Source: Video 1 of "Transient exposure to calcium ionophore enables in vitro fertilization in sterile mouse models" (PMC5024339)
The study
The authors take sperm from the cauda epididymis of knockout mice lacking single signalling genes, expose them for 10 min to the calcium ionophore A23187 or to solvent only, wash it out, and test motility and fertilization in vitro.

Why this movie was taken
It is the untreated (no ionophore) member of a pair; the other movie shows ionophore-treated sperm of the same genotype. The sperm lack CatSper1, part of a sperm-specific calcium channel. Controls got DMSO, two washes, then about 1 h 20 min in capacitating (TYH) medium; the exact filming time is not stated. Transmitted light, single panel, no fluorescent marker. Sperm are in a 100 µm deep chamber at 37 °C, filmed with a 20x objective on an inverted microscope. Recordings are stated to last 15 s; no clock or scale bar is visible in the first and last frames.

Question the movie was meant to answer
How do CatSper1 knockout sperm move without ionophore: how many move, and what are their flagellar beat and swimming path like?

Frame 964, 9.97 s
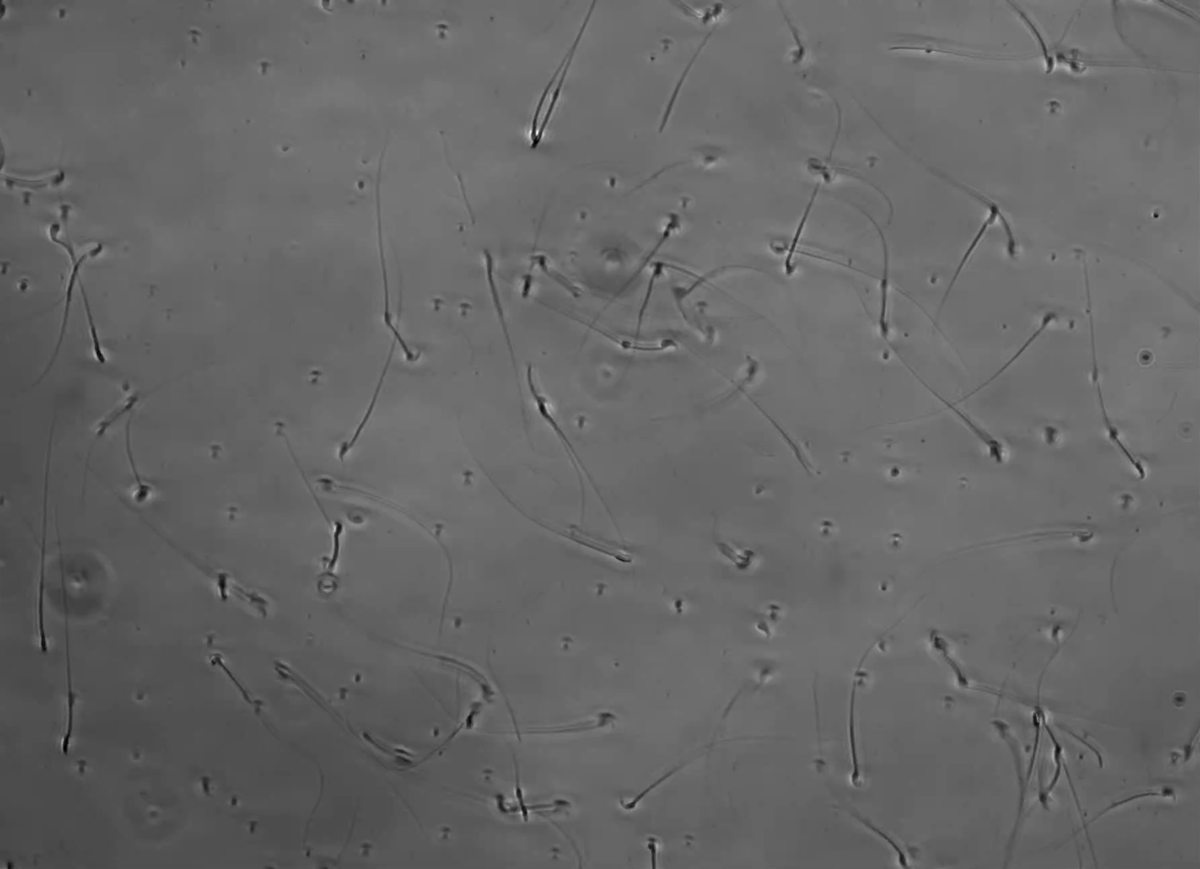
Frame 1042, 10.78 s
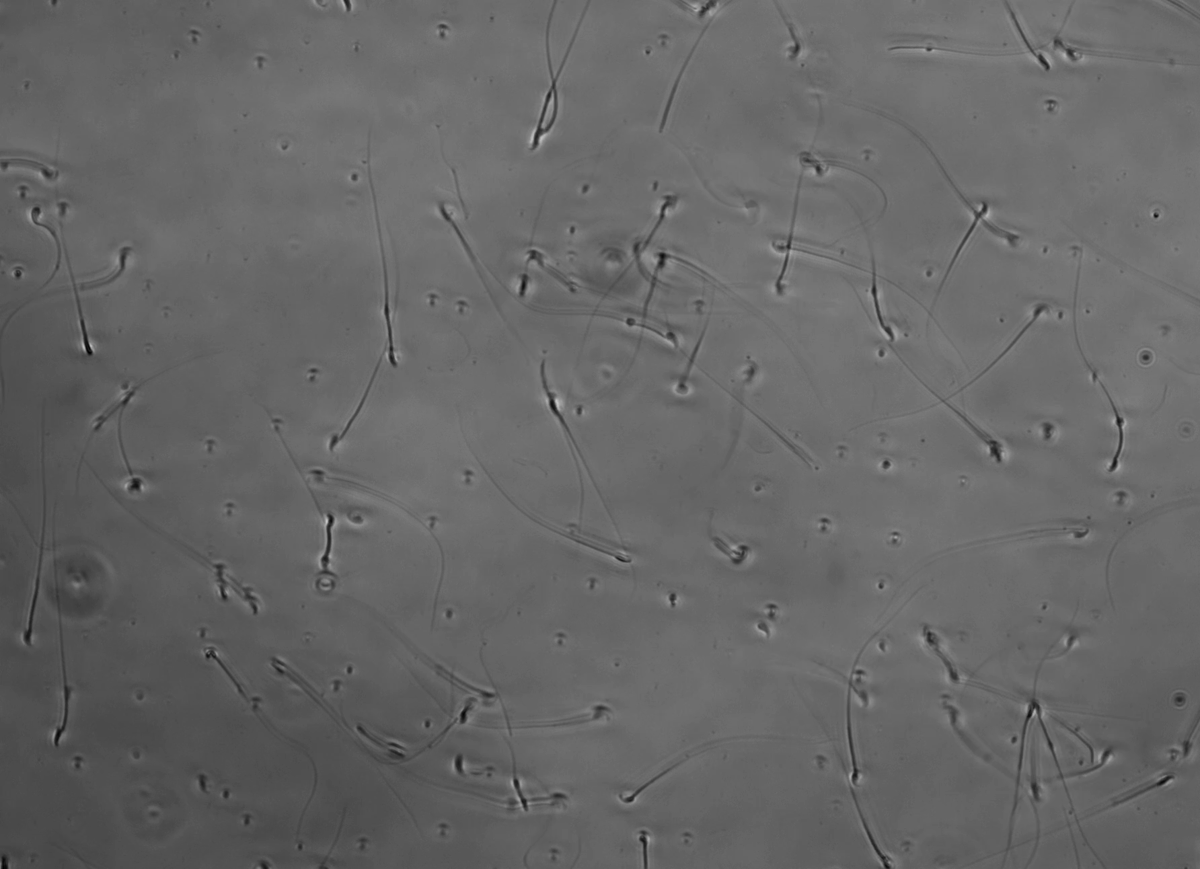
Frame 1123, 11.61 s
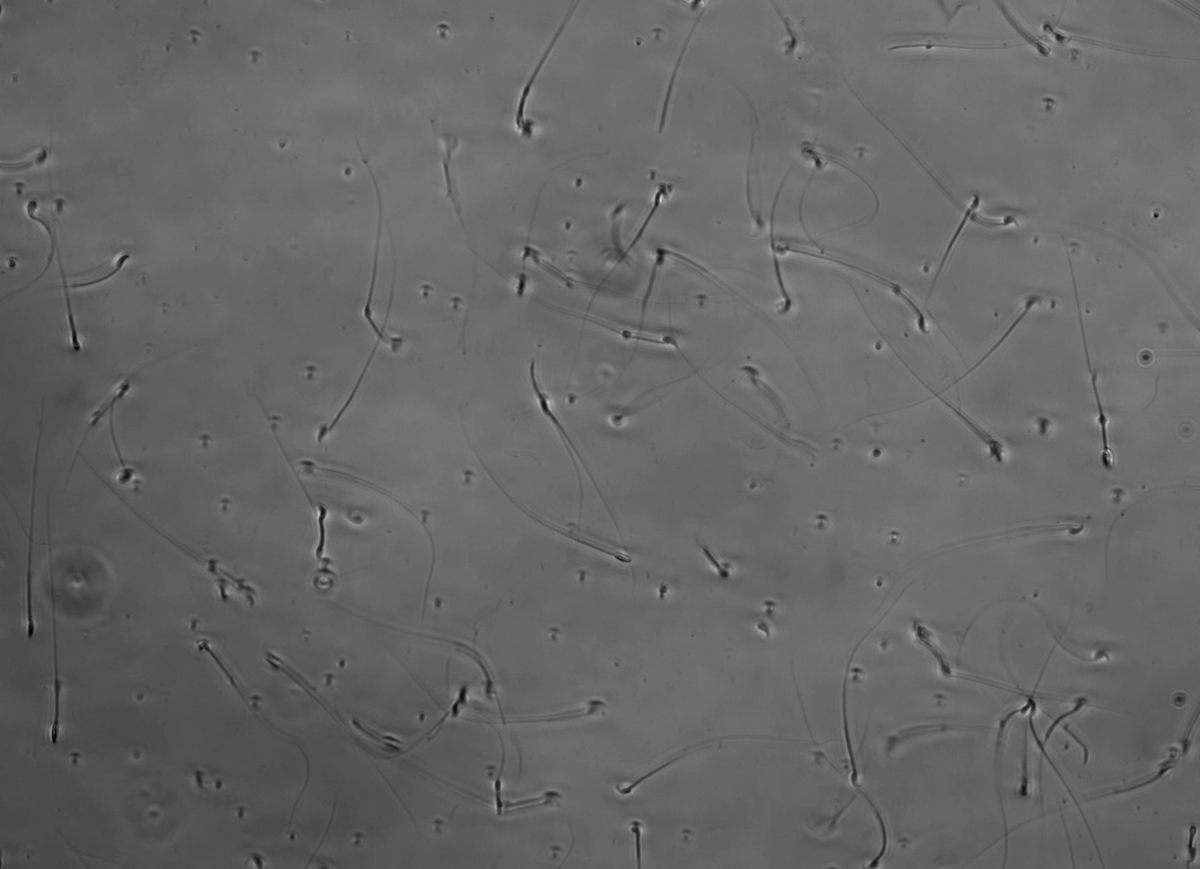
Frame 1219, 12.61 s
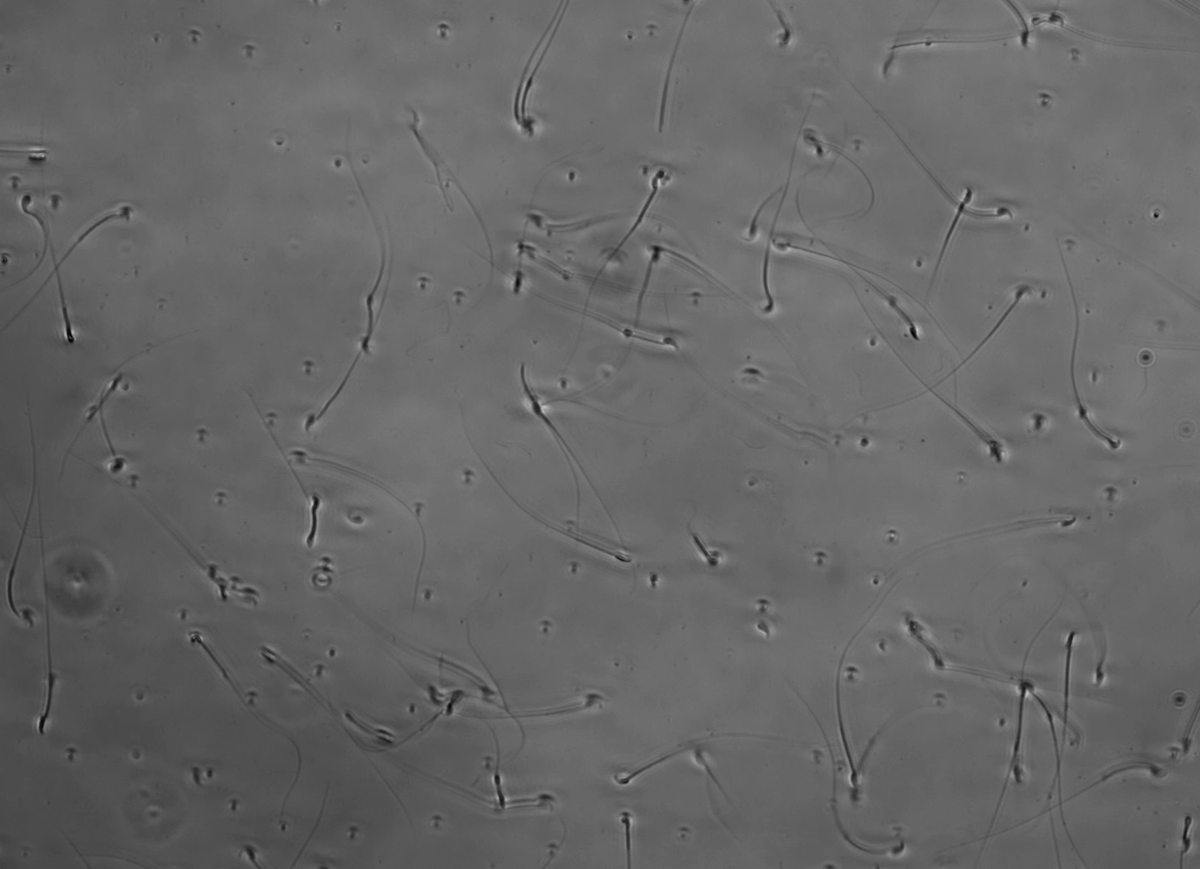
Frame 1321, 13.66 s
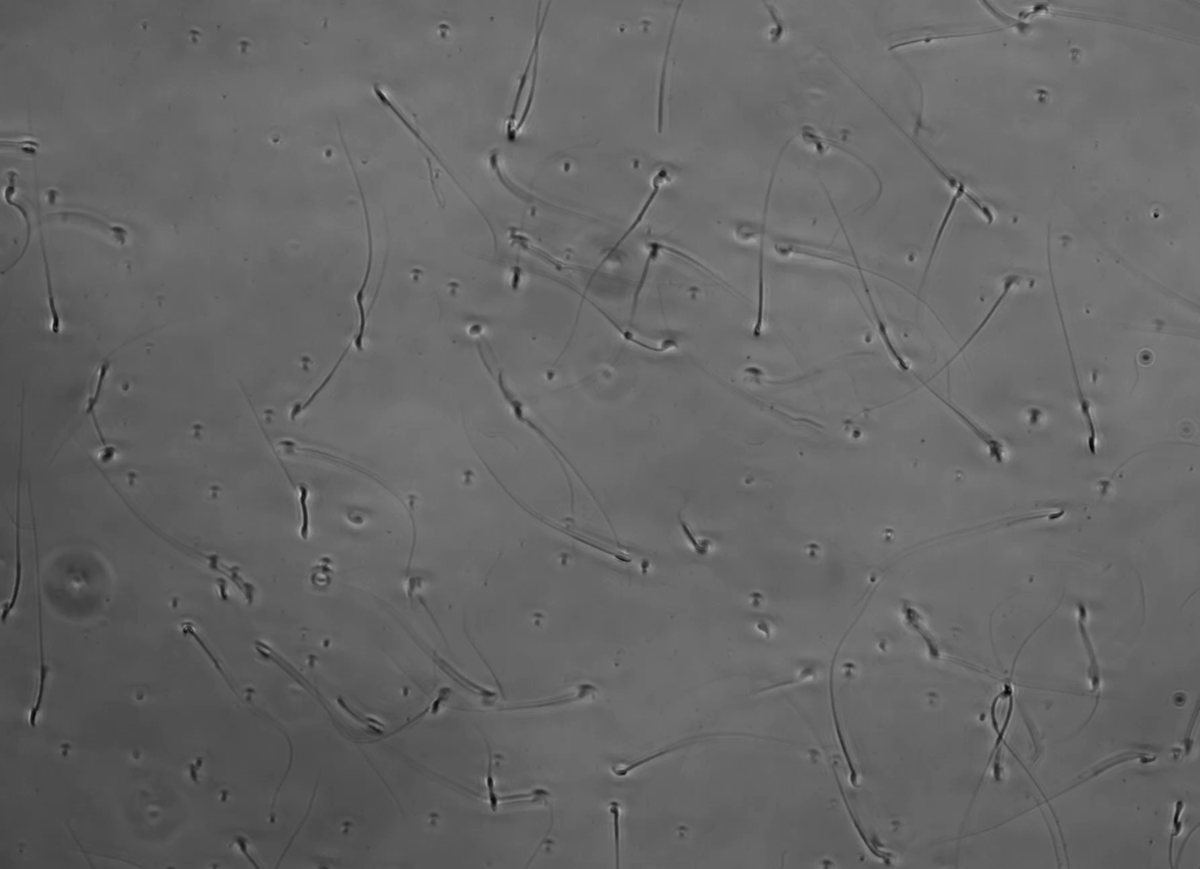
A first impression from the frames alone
A free swimmer slows, stops beside another sperm's head, then pivots there. Seen: a faint sperm curves from rightward to downward between about 9.4 and 11.1 s, advancing less in each interval. Its head then stays at almost the same place until 15 s, while its tail goes from up (11.1 s) through right (12.9-14.1 s) to down (14.6 s). Inference: this looks like an attachment event, converting a swimmer to a pivoting beater with no sign that the beat failed. It would directly show that adhesion can make a non-progressive cell out of a motile one. Attachment to glass, to the neighbour's head or to its flagellum cannot be separated.

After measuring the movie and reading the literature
A swimming sperm stops and turns in place
One mouse sperm lacking the CatSper1 calcium channel swims in a curve, stops making headway and then turns around its head while its tail keeps beating, but its head drifts like nearby loose material, so firm sticking to the glass is not shown.

The test that matters most went against firm attachment. If the sperm had stuck to the glass, its head should stay still while loose material drifts past. A second pivoting cell in the same field does that: its head moves 0.04 px/s over 13 s. The sperm in question does not. After 12.7 s its head moves about (-3.8, -3.4) px/s, much like loose material beside it at about (-2.5, -4.4). Over the whole hold it drifts left at 4.4 px/s, with a 95% range of 3.5 to 5.2. The apparently fixed dot used earlier as a landmark never leaves its pixel in 15 s and may be dirt in the optics.

The observation itself stands, for one cell in one movie. In the untreated CatSper1-knockout film a swimmer curves right and down from about 9.4 s, loses headway, and from about 11 s turns around its head to the end. One head was followed through every kept frame across the stop. Speed falls from about 190 px/s to 60-80 px/s over the second before the stop, then mostly below 20 px/s with bursts of 26-37. The tail direction changes by about 220 degrees clockwise in 4.1 s, unevenly and with reversals; an automatic tracker gave half that rate and then failed. The free turn had the same sense. The flagellum still bends at the end.

The best reading is a weak hold at the head: a slipping contact with a wall, or attachment to something that drifts. A head merely pushed against the wall without adhesion is not excluded. The bright-headed neighbour is an unlikely anchor, because it moves downward while this head moves up and left. Adhesion as the cause, the point of contact and any role of CatSper1 are untested. Depth was not measured, and about 12 images per second cannot give a beat frequency.

The other films do not settle it: 0 of 2 followable ones showed such an event in the region examined, and the rest were unsuitable.

The source paper does not report the event; all three figures and the supplement were opened. Babcock and colleagues already describe mouse sperm that tether loosely by the head to surfaces or other cells, spin, release and reattach, including a free swimmer that became surface-tethered. They did not study free-swimming CatSper-null sperm, so only the genotype is left as new, in a single cell with no wild-type comparison.

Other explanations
1. Firm attachment to glass: for, the second cell shows it occurs in this field; against, the target drifts with nearby loose material after 12.7 s while that cell does not. About 10%. 
2. Attachment to the bright-headed neighbour's head: for, about 30 px away; against, that neighbour's head moved (786,245)->(776,267), and parts of it tracked late move downward at about 10-13 px/s while the target moves up-left. About 3%. Its flagellum or another flagellum falls under the drifting-anchor reading. 
3. No attachment: head pushed against a wall by an obliquely swimming cell, or spinning in place: for, drift matches the fluid, only a short part of the tail is in focus late, the head changes focus on arrival; against, a free cell that swam at 190 px/s stays within about 6 px for 4 s with a steadily focused head. About 12%. 
4. Different cells arriving and pivoting: against, frame-by-frame continuity. Under 2%. 
5. Beat failure or repeated frames: against, the flagellum keeps changing shape and distinct images continue. Under 2%.

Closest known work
Nearest, opened in passages: PMC4354980 (Babcock 2014). Mouse sperm tether loosely at the head to surfaces or other cells and spin about the site; head orientation sets CW or CCW in both free circling and tethered spinning; one field includes 'a transiently free-swimming cell (e) that subsequently became surface-tethered'; release and reattachment are described. Same: a free swimmer that comes to spin about its head. Differs: they state they did not examine free-swimming CatSper-null sperm; here the cell is CatSper1 KO, and surface tethering is not established. 
Seen only as abstracts in search: PMC5680276 (human sperm tethered by the head rotate around the tethering point); PMC5134015 (model of sperm near adhesive substrates); PMC9502204 (conserved clockwise path chirality of mouse sperm). 
PMC299830 (Carlson 2003, CatSper1-null flagellar function): not in the open collection, so not tested. 
Left as new: only the genotype, in one cell.

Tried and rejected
My first claim that the head is fixed to glass while debris drifts was dropped: measured drift contradicts it, and the reference dot may be optical dirt. Two other cells were first considered as the target: the held cell near (752,371), which became the control, and a swimmer that arcs clockwise without stopping from 10 to 15 s. Whole-image phase correlation was unstable in some frames. The automatic tail-angle tracker lost lock and disagrees with the plot reading (27 against 54 deg/s). Colour-coded time projections still show circular swimmer tracks at bottom right in all three 5 s windows, but did not yield a reliable count of swimmers or stops, so no rate is given.

